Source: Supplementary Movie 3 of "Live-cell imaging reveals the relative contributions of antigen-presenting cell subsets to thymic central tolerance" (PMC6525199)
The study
The authors overlay labelled mouse thymocytes on live thymic slices and use two-photon microscopy to follow their movement, calcium signalling and contacts with antigen-presenting cells, with or without the model self-antigen ovalbumin (OVA).

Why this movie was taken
It is the no-OVA control for slices that express OVA. OT-I CD8 single-positive thymocytes (OVA-specific T-cell receptor, Rag2-/- background) migrate in a wild-type slice carrying the CD11c-EYFP reporter, which marks dendritic cells (yellow). Thymocytes carry the calcium dye Indo1 and are pseudocoloured by emission ratio, from purple (low calcium) to white (high); the bottom bar runs from 0 to about 2. Lines are thymocyte paths coloured by time (bar at top left, blue to red). The right side is medulla, the left half cortex. Single panel; maximum projection through 40 µm depth, one image every 15 s for about 15 min, clock at top left. Scale bar 30 µm.

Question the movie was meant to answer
How do OT-I thymocytes move, where do they go, and what is their calcium level in a slice without OVA?

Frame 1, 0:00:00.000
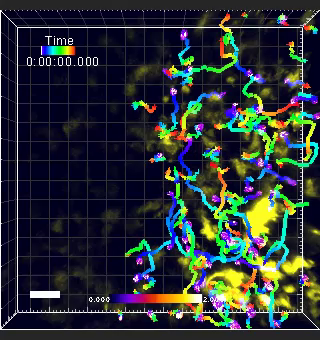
The thymic medulla is where newly selected T cells are tested for self-reactivity. CD8 single-positive thymocytes, drawn there from the cortex largely by CCR7 chemokine signals, crawl between dendritic cells and medullary epithelial cells, sampling peptide-MHC. In other work, a strong T-cell receptor match raises cytosolic calcium and slows or arrests the thymocyte, a step towards deletion or regulatory fate. Every OT-I thymocyte here carries the same OVA-specific receptor, but this slice lacks OVA, so the movie asks how these cells behave when dendritic cells are present without their strong agonist.

At the start, the thymocytes already lie almost entirely in the medulla and along its border, leaving the cortex nearly empty, as expected of mature CD8 cells that have entered the slice and settled there. Most have a low Indo1 ratio, consistent with resting calcium; the scattered high pixels within them are probably ratio noise. CD11c-EYFP dendritic cells are brightest in one part of the medulla, with several thymocytes beside them; overlap in this depth projection does not prove contact. The paths, already drawn for the whole recording, forecast mixed behaviour: some cells will travel many tens of micrometres with turns and loops, while others stay confined to short, tangled paths.

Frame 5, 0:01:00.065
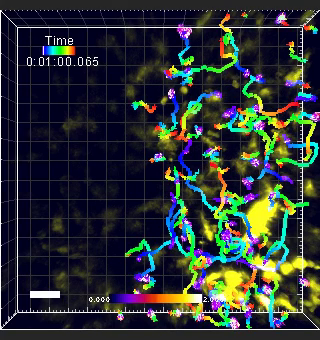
Without OVA, the thymocytes keep crawling through the medulla at uneven speeds while their calcium stays mostly at rest. One thymocite running between the bright CD11c-EYFP dendritic cells advances steadily along its path, covering roughly 15 µm in this minute, while many others move only a few micrometres or wobble in place. Pausing is therefore not, by itself, evidence of antigen recognition here: slow cells keep a largely low Indo1 ratio, as the moving ones do. They may instead be turning, squeezing through dense stroma, or holding brief contacts with weak self-ligands.

A thymocyte beside the largest dendritic cell shifts only slightly and loses some high-ratio pixels, so it shows no sustained calcium rise. Another near the top of the medulla looks larger and more speckled by the end, but could be changing shape or projected with a neighbour; one frame does not establish signalling. The dendritic cells largely hold position, as a scaffold that the thymocytes scan, and the cortex stays almost free of them.

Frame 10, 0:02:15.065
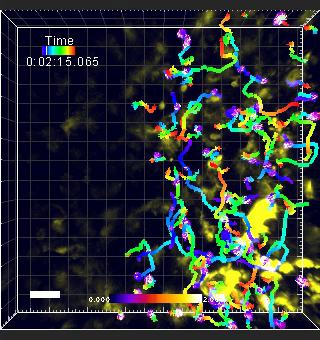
The thymocytes are switching between pausing and running, as expected of searching cells without their agonist. The clearest example lies between the bright CD11c-EYFP dendritic cells: a thymocyte lingering in a tangled stretch of its path elongates, then moves off around a loop, covering roughly 20 µm, mostly between about 1:15 and 2:00, before slowing again. Such release probably reflects renewed front–rear polarity and actin-driven crawling, with no strong T-cell receptor stop signal to hold the cell.

As it moves, this cell seems to gain high-ratio Indo1 pixels, but only where it crosses bright EYFP and the drawn paths, whose signal adds to its own. Across the field, the parts of thymocytes clear of both stay mostly low, so a calcium rise is not shown.

A border thymocyte does not pause at all: it follows a winding path for about 20 µm, after roughly 15 µm in the first minute, so steady runners coexist with stop-and-go cells. The enlarged cell at the top of the medulla stretches along its path, favouring shape change or overlap over signalling, and one beside the largest dendritic cell stays put without a building signal.

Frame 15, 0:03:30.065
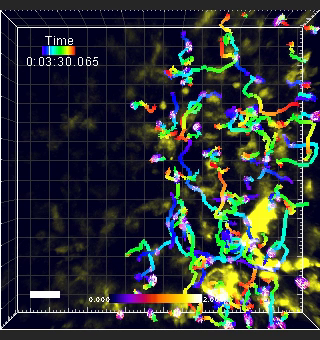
Thymocytes near dendritic cells keep moving on, as expected of brief scanning contacts without a strong stop signal. One leaves the bright CD11c-EYFP strip below the largest dendritic cell, advancing about 10 µm; another works along that cell's flank. The departing thymocyte looks less saturated once clear of the strip, which strengthens the suspicion that EYFP overlap inflates the apparent Indo1 ratio.

Farther from these bright cells, a border thymocyte pushes deeper into the medulla, covering roughly 20 µm in this 75 s, probably by actin-driven crawling through gaps in the stroma. The formerly enlarged cell near the top becomes compact and shifts about 10 µm, so its earlier appearance was not the start of lasting arrest. Slow neighbours still show no sustained calcium rise.

One thymocyte comes into view on the cortical side, perhaps from another depth. Its appearance alone does not show migration from the cortex, which otherwise remains nearly empty of labelled thymocytes.

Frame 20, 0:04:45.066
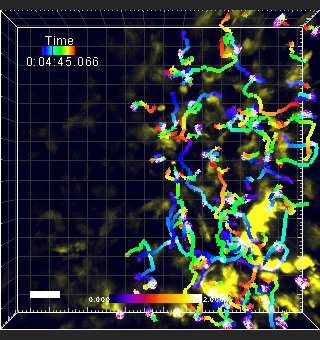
The thymocytes keep scanning and letting go, including at the largest dendritic cell. The thymocyte working along its flank slows for about half a minute, then crawls on in the same direction for roughly 10 µm and leaves that flank, while the one that left the strip below rounds a bend. If the first truly touched the dendritic cell, its release fits a self-ligand too weak to hold it. The border thymocyte noted earlier runs another 18 µm or so into the medulla; since the start it has followed about 80 µm of path, near 17 µm per minute, beside neighbours that barely shift.

Traffic also crosses the lower border. A thymocyte that began near the cortical edge is now about 37 µm from its starting point, further into the medulla, perhaps following a medullary chemokine gradient, while a second one leaves the same place. The thymocyte on the upper cortical side stays almost in place.

Many cells look whiter on their paths, but there the path's own display adds to the Indo1 signal; away from the paths the ratio is as low as before. The persistent bright patch at the base of the largest dendritic cell likewise combines thymocytes, paths and EYFP, so it is not evidence of sustained calcium.

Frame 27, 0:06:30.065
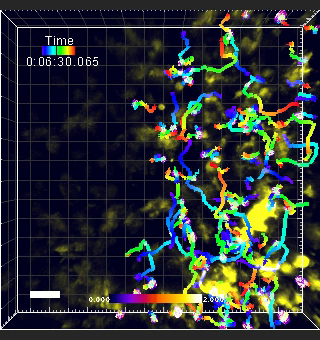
A thymocyte makes the fastest run so far, showing how quickly these cells can cross the medulla when nothing stops them. From the bend below the largest dendritic cell, it turns onto the straight stretch alongside that cell and covers roughly 30 µm in about a minute, mostly after 5:00, nearly twice the average pace of the earlier border runner. Such straight running probably reflects stable front–rear polarity, perhaps guided by stromal fibres or chemokines. By 6:00 it has reached the dendritic cell's far end, where it slows and overlaps another thymocyte, so contact or arrest cannot be judged.

A second thymocyte, following it from the strip below, turns off at the bend and doubles back towards the strip. The two split at the same place, which argues against a single fixed track guiding both. Elsewhere, a thymocyte near the top of the medulla climbs about 15 µm.

Calcium gives no sign of a shared rise: away from the drawn paths and EYFP, the Indo1 ratio stays mostly low. One slow cell at the lower edge looks conspicuously high, but it lies over EYFP signal, which raises its apparent ratio. The thymocyte on the upper cortical side barely moves.

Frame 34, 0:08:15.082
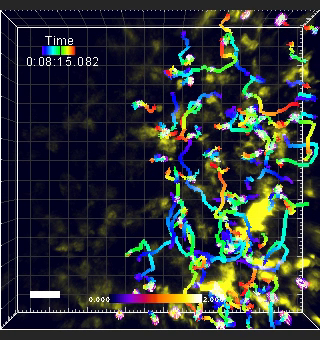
Thymocytes continue their stop-and-go search, and lingering in one place again does not prevent a later run. The fast runner is a good test. After pausing for about half a minute to three quarters of a minute at the far end of the largest CD11c-EYFP dendritic cell, a thymocyte on the same continuing path, probably the runner itself, moves on by about 20–25 µm and leaves the imaged volume by 8:00. A brief stop beside a dendritic cell, without OVA, therefore need not become arrest.

Near the top of the medulla, a thymocyte emerges from a slow group and advances about 20 µm along its path, and a border thymocyte travels a similar distance towards a knot of crossing paths. At the lower border another heads the other way, moving about 19 µm outwards to the cortical edge, so these cells do not move only inwards. The upper cortical-side cell edges only a few micrometres towards the medulla.

The dendritic cells are less passive than my "scaffold" image implied: those below the largest one hold their place but change outline, with one mass filling a notch and growing taller. They are probably moving processes, which could make and break contacts even with slow thymocytes. No thymocyte clear of paths and EYFP shows a building calcium signal.

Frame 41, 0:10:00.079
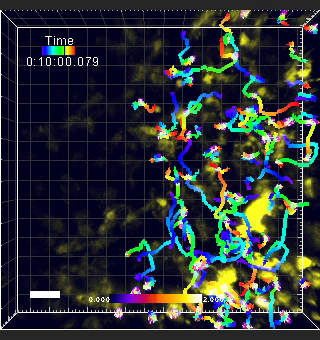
The search continues at uneven speed. The thymocyte that had left the slow group near the top of the medulla runs on, covering roughly 25 µm by about 9:30, then pauses at a bend with no clear dendritic cell at its side. A pause there is more likely a change of polarity or a physical obstacle than antigen recognition, though unlabelled epithelial cells could also hold it. Another upper thymocyte drifts only about 10 µm.

At the border knot of crossing paths, the newly arrived thymocyte meets another already there, and together they form a broader patch from about 9:00. Its high apparent Indo1 ratio comes from overlapping cells lying on several drawn paths, so it reports crowding rather than calcium signalling. Near the lower medullary edge, a thymocyte crawls about 14 µm off an EYFP-bright area. Away from paths and dendritic cells, the ratio is still mostly low.

Beside the base of the largest CD11c-EYFP dendritic cell, a thymocyte comes into view around 8:45, perhaps from another depth, and lingers. Nearby dendritic cells keep reshaping without relocating, and the cortex remains almost free of thymocytes.

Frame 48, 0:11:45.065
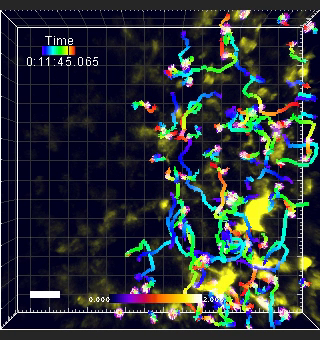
Pauses without OVA keep ending in release. The thymocyte that stopped at the bend near the top of the medulla moves off again by roughly 10 µm, making a temporary obstacle or loss of polarity likelier than lasting antigen arrest. Two others in the upper medulla advance about 14 and 20 µm. On the border-facing side of the largest CD11c-EYFP dendritic cell, a thymocyte that had lingered elongates along its path at the end, probably re-establishing a front for crawling.

Nearby, a slow thymocyte looks rounder and broader from about 10:15 and shows two lobes by the end, so a second cell has probably moved in beside it. It seems rich in high-ratio Indo1 pixels, but mainly where it covers a knot of drawn paths; the part that projects clear of them is mostly low for much of that time. It lies several micrometres from the dendritic cell's bright body, so neither contact nor a calcium response is shown.

The bright patch at the border knot shrinks as the thymocytes there separate. Dendritic cells again reshape in place.

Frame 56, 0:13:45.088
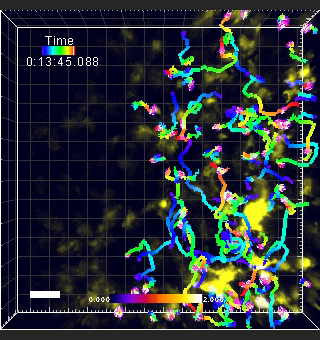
The search reaches one of its clearest restarts. The thymocyte that elongated on the border-facing side of the largest CD11c-EYFP dendritic cell now runs along its path for roughly 35–40 µm, more than two-thirds of it by 13:00, then slows where it overlaps another thymocyte. Elongation before the run supports the idea that it was rebuilding a crawling front, and it leaves the dendritic cell's neighbourhood without arresting. In the upper medulla, one thymocyte advances about 20 µm and another, near the top, about 14 µm.

The round thymocyte beside that route becomes smaller, favouring separation of overlapping cells over a calcium response. Calcium is steady across the field: thymocytes look less white than a few minutes ago only where they lie on their drawn paths, whose display colour changes with time, while the parts clear of paths keep the same mostly low Indo1 ratio.

Below the bright dendritic-cell strip, a thymocyte looks broader and retains high-ratio pixels from about 13:30. It overlaps EYFP there, so a true calcium rise cannot be read from it. The cortical-side thymocyte, slow for most of the movie, has moved another 8 µm or so towards the medulla.

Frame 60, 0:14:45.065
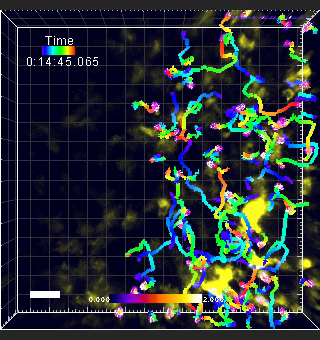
At the end of the recording, the thymocytes are still searching, with no sign of collective arrest. The thymocyte that ran from the border side of the largest CD11c-EYFP dendritic cell leaves its overlap with a neighbour and creeps on by roughly 10–14 µm, so that slowdown was probably a pause. In the upper medulla, one thymocyte advances about 15 µm and another, near the top, about 11 µm, while many others barely shift.

The broad thymocyte below the bright dendritic-cell strip narrows and elongates from about 14:15. Its Indo1 ratio looks mixed next to EYFP, so a calcium signal there is neither proven nor excluded, but it does not keep building.

Over the whole recording, these cells patrol the medulla unevenly and rarely enter the cortex. Away from drawn paths and bright dendritic cells, their calcium stays mostly low from start to end, without a shared rise-and-stop response. That fits at most weak or brief self-ligand encounters without OVA. This recording alone cannot show what OVA adds; that needs the matching OVA-expressing slice.

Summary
OT-I thymocytes search the thymic medulla at very uneven speeds, scanning antigen-presenting cells as they go. In other work, encounter with a negatively selecting ligand produces rapid calcium flux and arrest (PMC3660248); no shared response of that kind appears here. The cells already lay mainly in the medulla and along its border at 0:00. One border cell crawled about 80 µm by 4:45 without a clear pause, near 17 µm per minute. Another worked along the largest CD11c-EYFP dendritic cell and crawled on past it by 4:45. A third ran about 30 µm between 5:00 and 6:00, slowed at that dendritic cell's far end, and probably moved on again by 7:45. A fourth elongated, then ran 35–40 µm, mostly between 11:45 and 13:00. Such restarts probably reflect renewed polarity and actin-driven crawling. Many others barely moved.

Calcium stayed mostly low. The drawn paths and EYFP add to the thymocyte display, so cells looked whiter in mid-movie; in thymocyte areas clear of the paths, about a quarter of pixels were high-ratio throughout, with no trend. Dendritic cells reshaped, probably through moving processes, so contacts were not made by thymocyte movement alone.

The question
The movie answers well for movement and for the population's calcium. Without OVA, thymocytes move heterogeneously: the runs by 4:45, 6:00 and 13:45 show rapid crawling, while neighbours stay confined. They remain mostly in the medulla and along its border (0:00–14:45), with few labelled cells in cortex. Because they were already there at 0:00, the movie shows residence rather than how most of them arrived, and it shows no clear preference for dendritic cells.

Calcium is near its starting, mostly low level throughout, though projection overlap and pixel noise prevent a firm level for single cells. In the OVA-expressing slice from the same experiment (Supplementary Movie 1), by the same approximate tracking, fewer thymocyte tracks ever exceeded 10 µm in a minute (about 17%, against 46% here), and a larger share of off-path pixels was high-ratio (about 37%, against 23%). That fits OVA slowing the cells and raising calcium, but it is one slice of each kind, and EYFP overlap differs between them.

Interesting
First, the corticomedullary border may be permeable both ways. A thymocyte near the lower cortical edge moved about 37 µm into the medulla by 4:45; another from the same place turned outwards for about 19 µm between 6:30 and 8:15; and an upper cortical-side cell drifted about 20 µm towards the medulla after 6:30. High confidence in the movement, low in true exchange, because the border is unmarked. Longer tracking with a border marker and CCR7 blockade would test it.

Second, cells with one receptor differ greatly in speed: the border runner kept going for nearly five minutes while neighbours shifted a few micrometres. Without OVA, slowness is not by itself recognition; maturity, slice damage, stroma or unlabelled epithelial cells could cause it. High confidence in the difference, low in the cause. Labelling epithelium and maturation stage together would separate these.

Third, dendritic cells may relocate as well as reshape: a bright EYFP mass on the border-facing side of the largest one lost about half its signal by 3:30 and three-quarters by 11:45, while the rest of the medulla dimmed by only about 10–20%. Bleaching alone is therefore unlikely; it may have changed depth, moved or retracted. High confidence in the loss, low in the cause. Three-dimensional tracking with a second, photostable dendritic-cell label would test it.

